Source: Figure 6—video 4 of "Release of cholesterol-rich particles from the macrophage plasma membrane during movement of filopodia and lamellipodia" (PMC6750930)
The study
The authors culture mouse macrophages and ask where the ~30-nm particles found on the dish around these cells come from, using live-cell imaging, electron microscopy, cholesterol-binding probes and drugs that act on the cytoskeleton or on cell attachment. The particles themselves are far too small to be seen in this movie.

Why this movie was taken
It is one of four conditions filmed in parallel (vehicle, FAK inhibitor, acLDL, acLDL plus FAK inhibitor). Here mouse peritoneal macrophages on a glass-bottom dish are in medium with acetylated LDL (acLDL, 50 µg/ml), which loads them with cholesterol, and an inhibitor of focal adhesion kinase (FAK, 2 µM), a kinase important for focal adhesion disassembly. Single panel, greyscale transmitted-light-type image, no fluorescent marker; label 'AcLDL + FAK inhibitor' at the top. One image every 5 min for 30 h. No clock or scale bar is visible in the frames supplied.

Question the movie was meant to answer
How do the cells and their edges (filopodia and lamellipodia) behave over time under this combined treatment?

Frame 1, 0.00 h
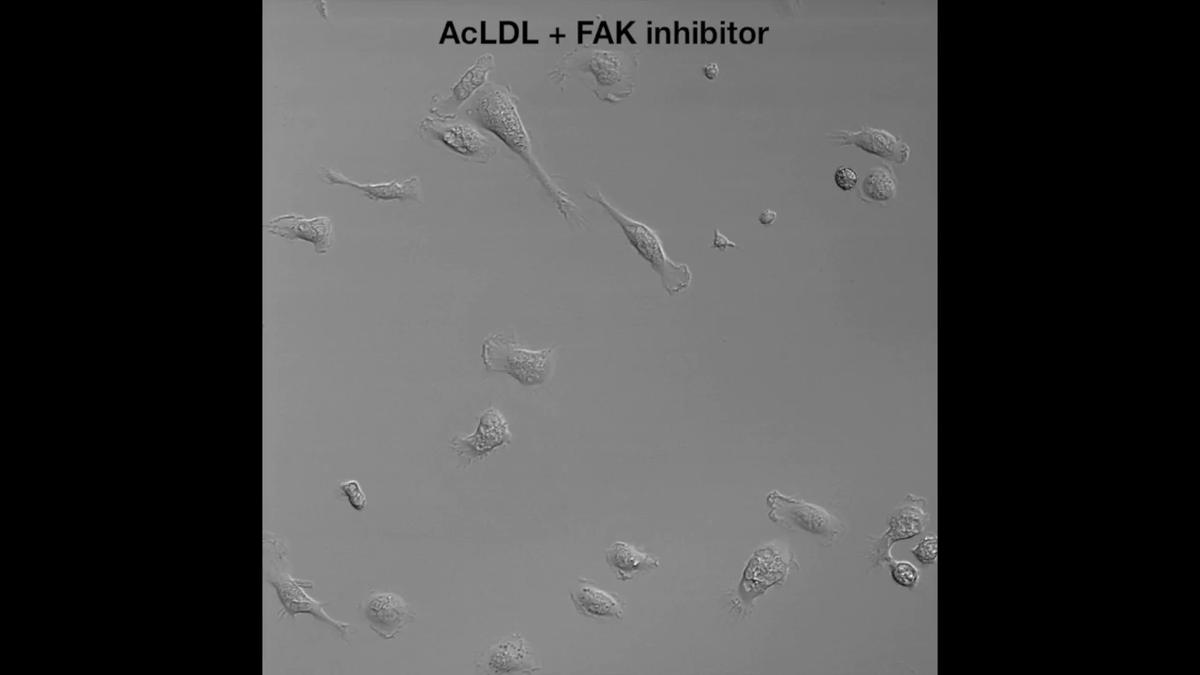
These mouse peritoneal macrophages are attached, spread and in many cases polarised, so their crawling machinery is in place at the start. In crawling macrophages generally, Arp2/3-branched actin pushes out a lamellipodium, bundled actin forms filopodia, and integrin adhesions grip the substrate, then must disassemble so the edge or rear can let go. FAK promotes that turnover, so inhibiting it should slow release and perhaps leave cells stretched or their edges less mobile. Scavenger receptors meanwhile take up acLDL, whose cholesterol is freed in lysosomes, then reaches the plasma membrane or is stored as ester droplets. The experiment asks whether edge movement persists when cholesterol loading is combined with impaired adhesion turnover, as a possible source of the particles on the dish.

The spindle-shaped cell near the centre has a broad, fan-like lamellipodium at one end and a thin tail at the other, while its neighbour tapers into a long process ending in fine spikes. Other cells carry ruffled margins and fringes of filopodia or retraction fibres, which one still image cannot separate. Granular, vacuole-filled cell bodies fit active endocytosis, but do not by themselves show cholesterol loading. A few small, round cells are probably weakly attached or dying.

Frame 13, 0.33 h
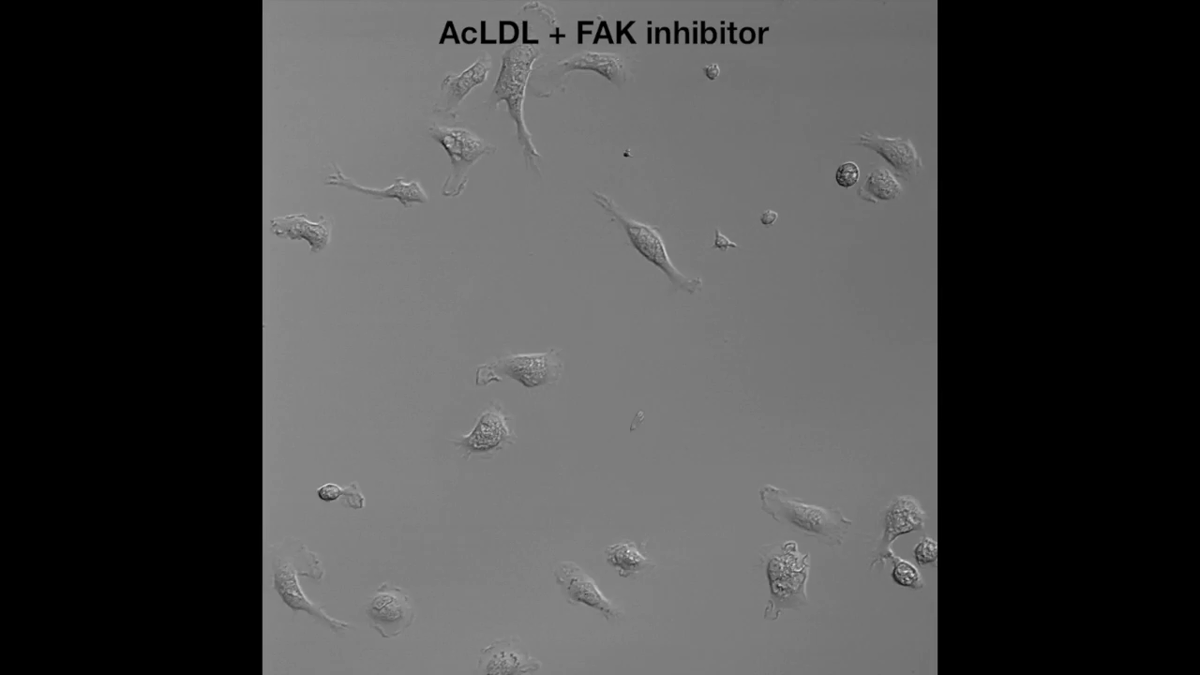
The macrophages are still remodelling their edges quickly and can still release their rears, so early FAK inhibition has not frozen adhesion turnover. Near the top, the large cell advances behind a broad ruffled front and draws in much of its long tail; its rear contacts must have let go, probably under myosin-driven contraction. The vacuole-rich cell beside it pushes out a new lamellipodium-tipped process, mostly within the last few minutes, as expected of a burst of branched-actin assembly.

The central spindle cell stays nearly in place while its front fan collapses, re-forms and narrows again, so protrusion there is not being converted into travel. Its persistent tail might reflect slow release, but untreated macrophages can do this too, and inhibitor action may still be incomplete.

One small, compact cell at lower left shifts and then spreads a lamellipodium, so it is viable and motile, unlike my earlier guess for the small cells. No cholesterol effect can be inferred yet.

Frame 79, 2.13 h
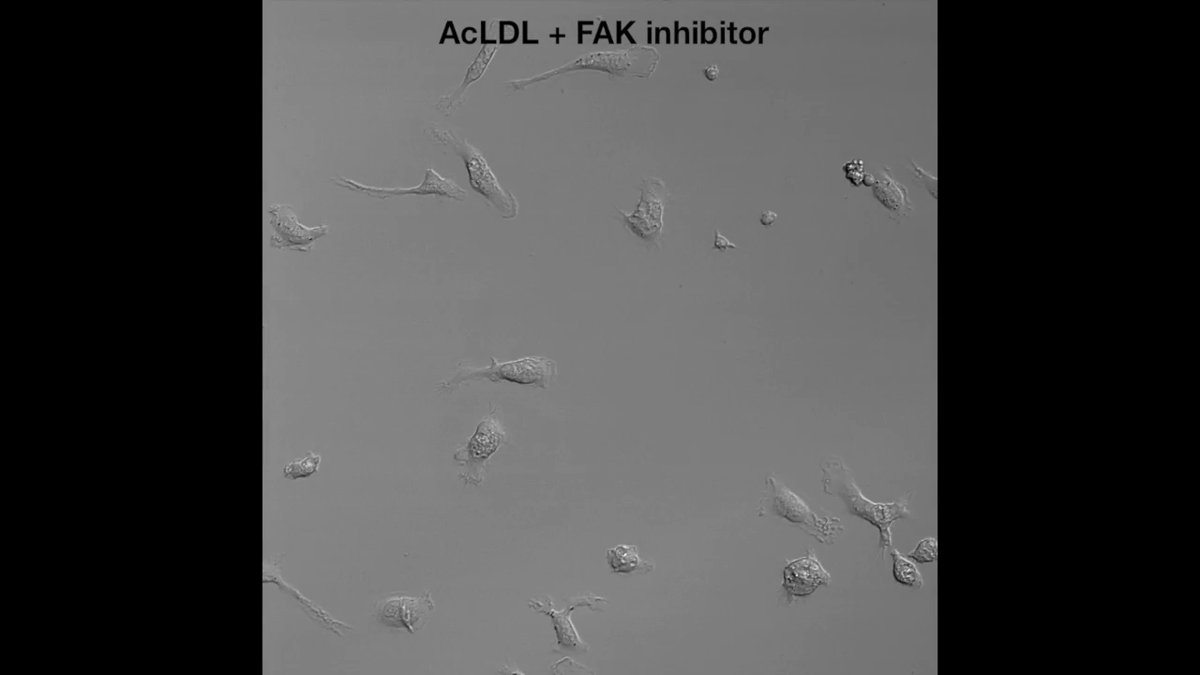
The macrophages keep repolarising, and rear release differs widely between cells. The central spindle cell holds its stretched form for about half an hour, then opens a side lamellipodium near 1.2 h, pulls in both ends and becomes compact, with a new front by 1.8 h. Its adhesions can therefore let go, which weakens my suggestion that its tail reflected slow release. The cell near the top switches polarity: its former front narrows into a long tail as a broad lamellipodium opens at the opposite end, probably as branched-actin assembly moves there.

Other rears stay anchored. The lower-left cell's body leaves the field while its tail tip barely moves, and the thin-tailed cell at upper left stretches forward from a nearly fixed end. This fits slowed adhesion turnover, but needs comparison with the parallel conditions.

The round cell at the right edge breaks into refractile blebs after about 1.5 h, which looks like apoptosis; its cause is unknown.

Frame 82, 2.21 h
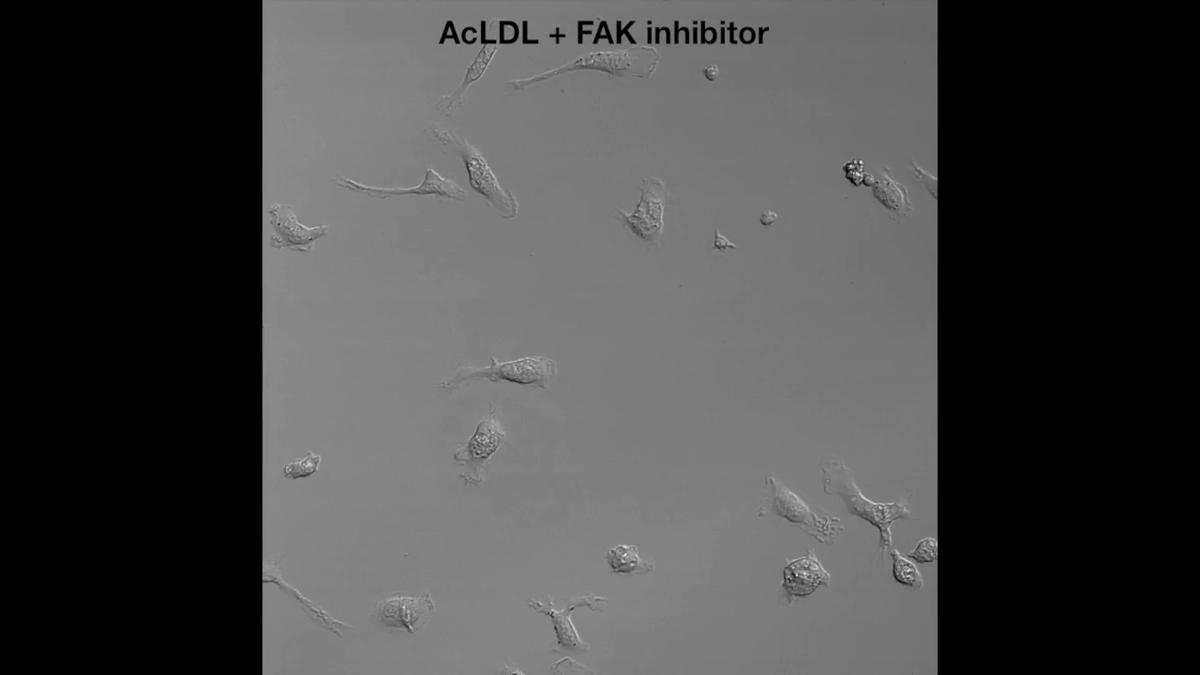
The macrophages rebuild most of their margins within this single five-minute step while their bodies barely move, so actin at the edge turns over faster than their adhesions can carry them forward. The compact central spindle cell swings its front lamellipodium to one side as a ruffled lobe. The cell near the top loses its smooth, broad fan to a ragged, split edge, and the thin-tailed cell at upper left raises a ruffled sheet from its flank, yet its tail tip hardly shifts.

At lower right, the three-armed cell folds up the rim of its front sheet, and the large cell below redistributes the spikes around its rim, which could be filopodia or retraction fibres. The dying cell regroups its blebs, so its membrane or fragments are still shifting. Early FAK inhibition has therefore left ruffling intact; five minutes is too short to judge whether rear release is slowed.

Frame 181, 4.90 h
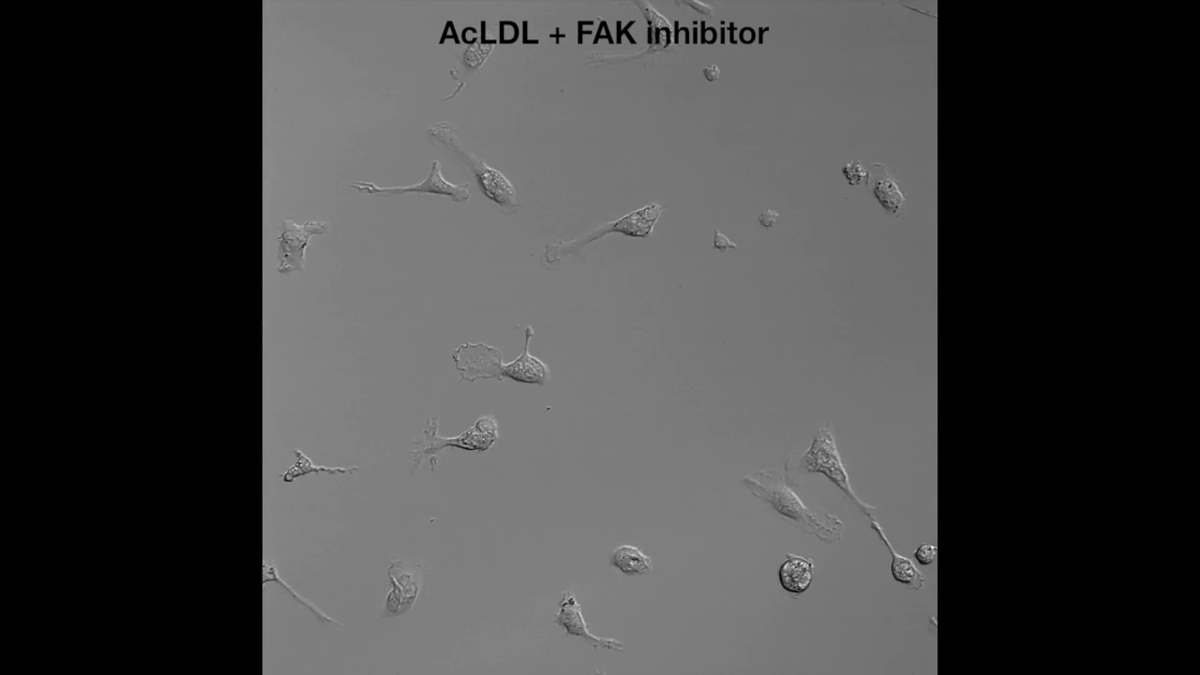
The macrophages keep making new fronts, but protrusion and travel are only loosely coupled. In the three-armed cell at lower right, a lamellipodium extends into a long sheet until about 3.5 h while the body lags. The body then moves into it, fastest after 4.5 h, and the rear thins into a long strand still joined to a neighbour's process. Actin-driven extension therefore comes first, with contraction and partial release probably following.

The spindle cell in the upper half reverses its polarity almost in place: its old front shrinks to a few spikes as a lamellipodium opens at the opposite end by 3.7 h, then lengthens into a fan-tipped process by 4.9 h. Below it, the upper of the two central cells throws out a stalked lamellipodium by 4.0 h, collapses it to a thin stalk, then opens a broad sheet from its tail. The lower one sends out a fringed process after 4 h.

The upper-left tail remains anchored, consistent with slow adhesion turnover but not diagnostic. The large cell at lower right repeatedly rounds and respreads, ending nearly round, probably from weakened attachment. The blebbed cell loses refractility after 3.5 h, suggesting lysis following apoptosis.

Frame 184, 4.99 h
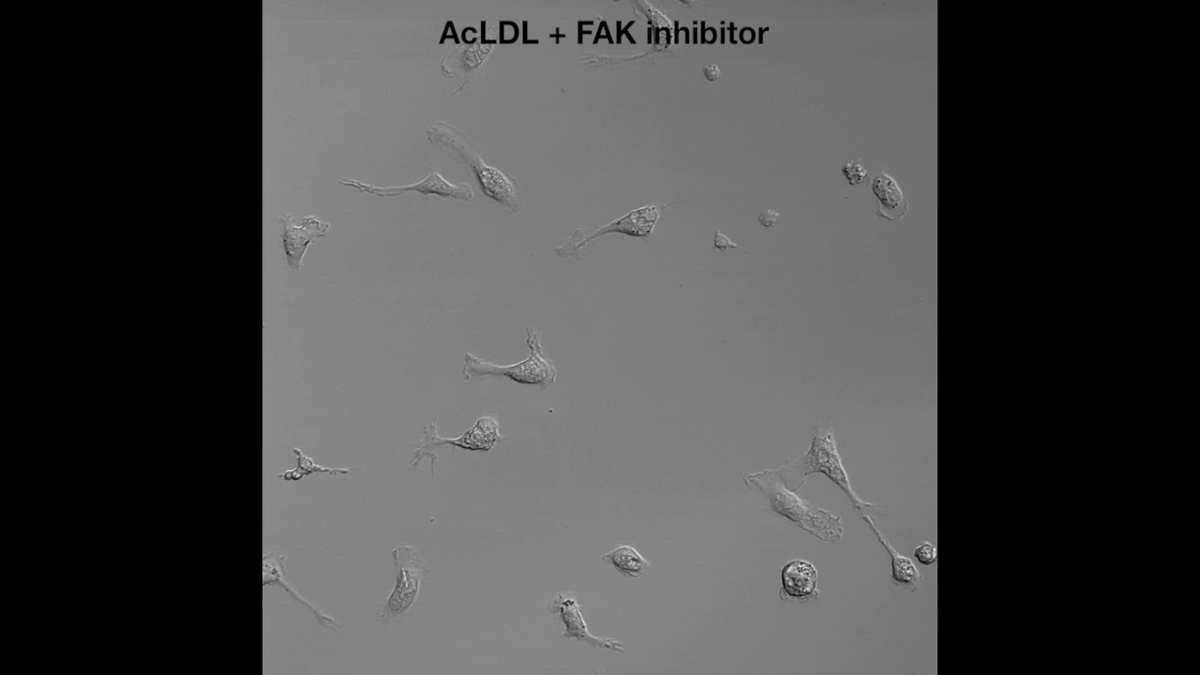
The macrophages rebuild their edges within about one five-minute sampling step, while their bodies hardly move. The three-armed cell at lower right spreads a thin sheet from its flank until it meets or overlaps the neighbouring cell. This speed fits branched-actin assembly with membrane advancing ahead of the body. Its fringed tail end now meets the other neighbour's process across at most a hairline gap, so the strand between them is a contact of two processes, thin but still in line.

The upper of the two central cells does the reverse: its broad sheet collapses to a tapered arm, its upper stalk widens into a spiky process, and a narrow margin appears on the far side of the body. The small cell at far right moves its lamellipodium to the opposite end. Adhesions under these new sheets are probably young and easily lost, so a FAK block need not stop them turning over.

The round cell stays round, but its small membrane flaps have moved around the rim, so its cortex is still active.

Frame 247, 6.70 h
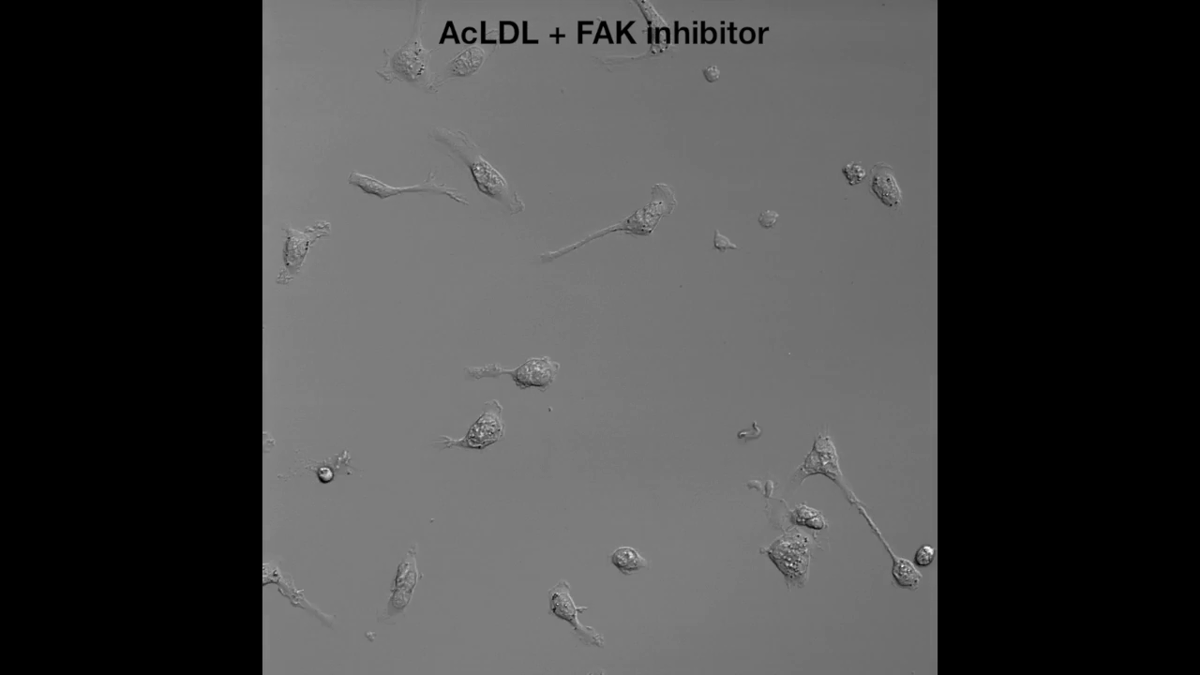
The macrophages can still move their bodies and retract whole processes, so FAK inhibition has not locked these adhesions. The upper-left cell reverses polarity: between about 5.8 and 6.4 h its body slides into the process I had called an anchored tail, and a thin new tail trails toward its old position. That hold therefore served as a foothold for travel, weakening it as evidence of failed release. Another cell enters from the top behind a ruffled margin, trailing a long rear process. The spindle cell in the upper half keeps its long tail fixed and, after about 6.3 h, opens a new lamellipodium at the opposite end.

The upper central cell loses its upper stalk and narrows its sheet to a ragged arm. The round cell at lower right respreads after 6.4 h, so its rounding was reversible. The flat cell above it contracts into a compact body, leaving fine strands, probably retraction fibres or torn membrane. At far left, a cell shrinks to a refractile ball beside beaded remnants, probably dying. The strand joining the three-armed cell to its neighbour holds throughout.

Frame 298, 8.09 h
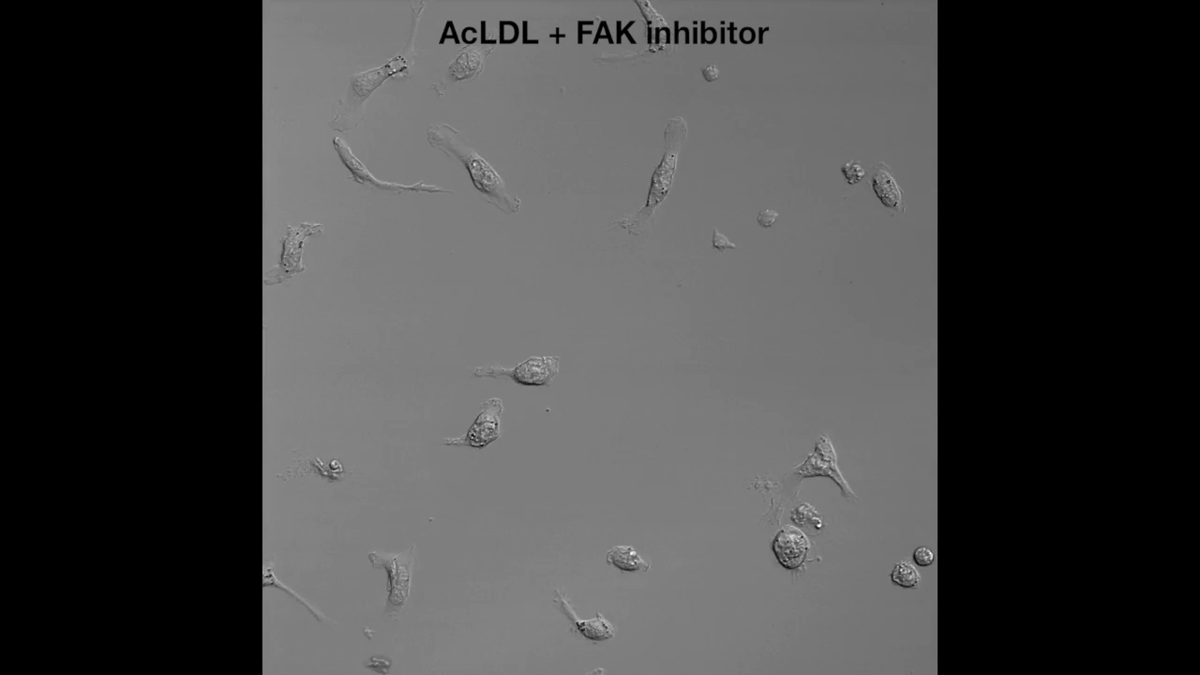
The macrophages can release long rear attachments within about 15 minutes, further evidence that FAK inhibition has not blocked detachment. Between 6.9 and 7.2 h, the spindle cell in the upper half pulls in most of its long tail, then lengthens its front lamellipodium. Over the same interval the strand between the three-armed cell and its neighbour parts at about 7.0 h where the two processes meet; the neighbour draws in nearly all of its process by 7.1 h, while the three-armed cell keeps a spiky stub. Stored tension, probably from myosin contraction, would explain such abrupt recoil after a long hold.

Elsewhere adhesion still holds. The top-left cell advances behind a broad sheet while its rear process stays fixed, and its vesicles lag at the rear. The bottom cell's body moves into its former process, leaving a new tail. The two central cells only ruffle.

The large lower-right cell rounds again by about 7.2 h, so its spreading remains unstable. The compact cell beside it becomes knobbly and blebbed, probably dying, and the refractile ball at far left dwindles to remnants. Neither death can be tied to treatment here.

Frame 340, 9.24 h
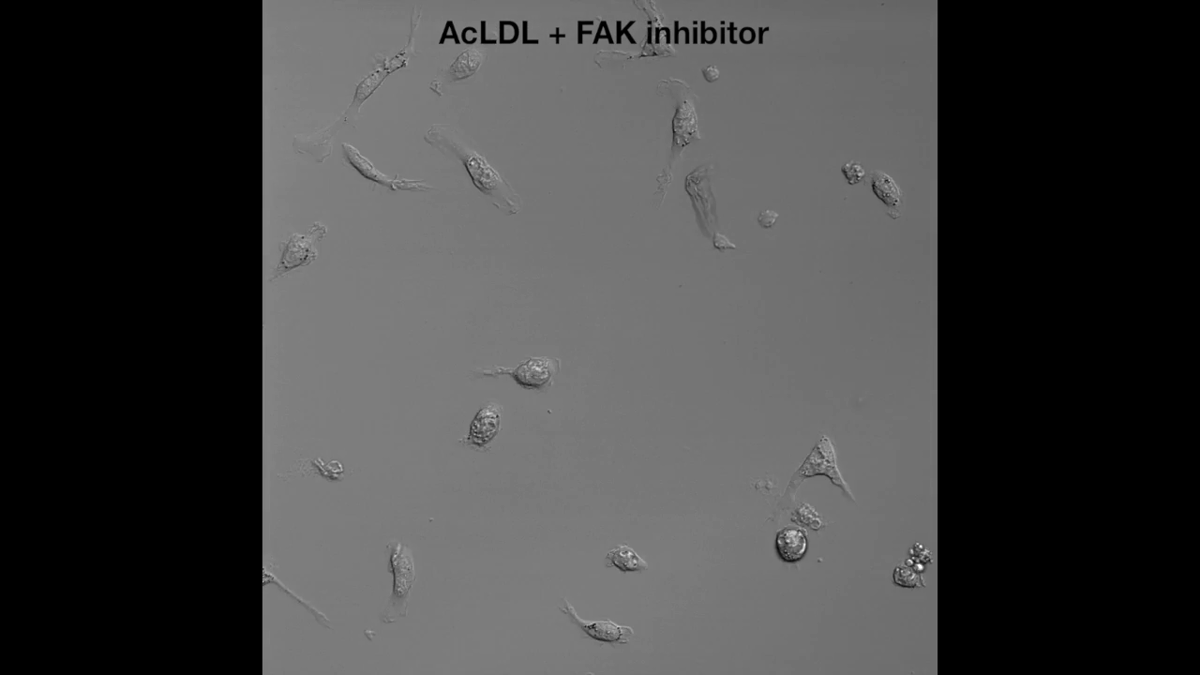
The macrophages continue to move by pairing protrusion with gradual rear release, still at odds with a complete block of adhesion turnover. The spindle cell in the upper half moves its body forward while its tail thins and its tip is drawn in. The top-left cell instead stretches: its front sheet advances on a narrow neck, but its rear process stays fixed, so tension is probably building. Of the two central cells, the lower loses its upper arm first, then its side process by about 9.0 h, and becomes compact.

The large lower-right cell contracts further, losing spikes around its rim, probably as weakened attachment lets cortical tension round it up. At the right edge, a small round cell bursts into refractile blebs between 8.86 and 9.05 h, probably apoptosis. The knobbly cell loses its refractile blebs, consistent with a dead remnant.

A wrinkled sheet lies over the far-left cell at about 9.2 h, and a similar one is beside the small triangular cell at the next image. It is probably loose cell material drifting over the dish, not a cell that has settled or spread.

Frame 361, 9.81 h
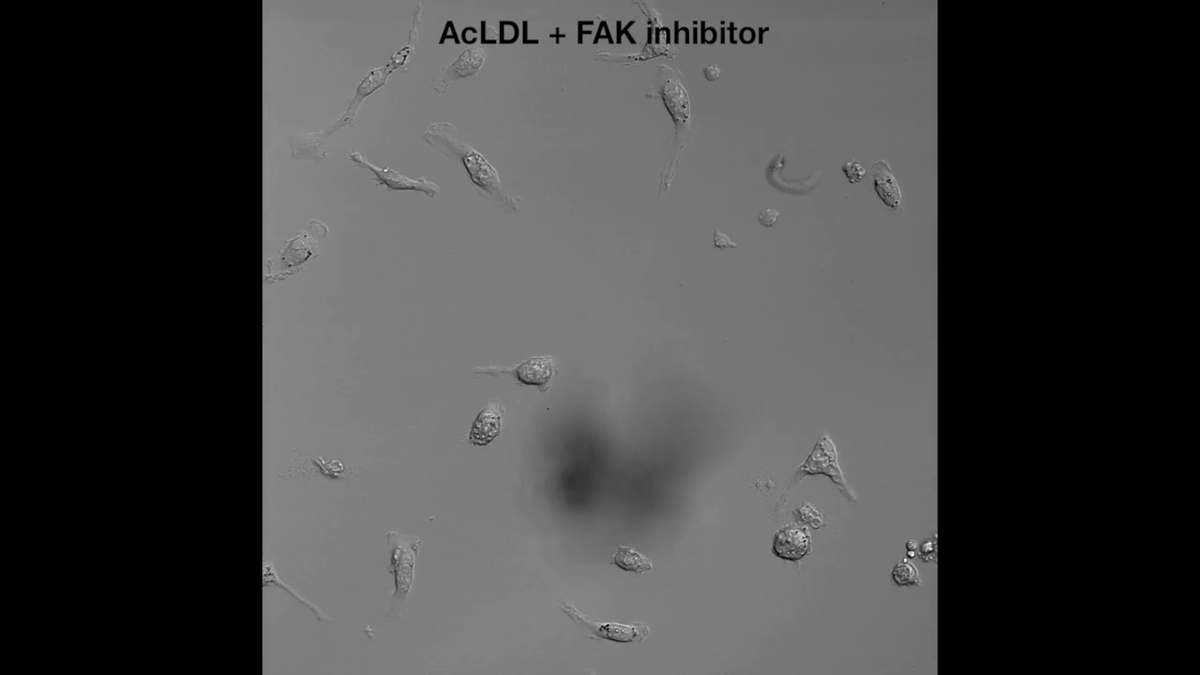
The macrophages still crawl by body transfer, but rear release remains uneven. The spindle cell in the upper half moves forward while its tail tip barely shifts, so the tail lengthens again. The upper-left spindle cell shifts its body into its former frayed process, leaving a thin tail. The far-right cell swaps its lamellipodium between its two ends several times without travelling, so its front never stabilises. The top-left cell stays stretched, its front and rear still held.

The large round cell extends a spike from its rim by 9.5 h, longest at 9.7 h, then loses most of it as the cell widens, flattens and its refractile edge softens. It may be beginning to respread, and is still alive. The dying cell at lower right separates into refractile fragments, consistent with apoptotic bodies. The drifting sheet has left the small triangular cell by 9.3 h, and the late dark blur is probably another floating object, out of focus.

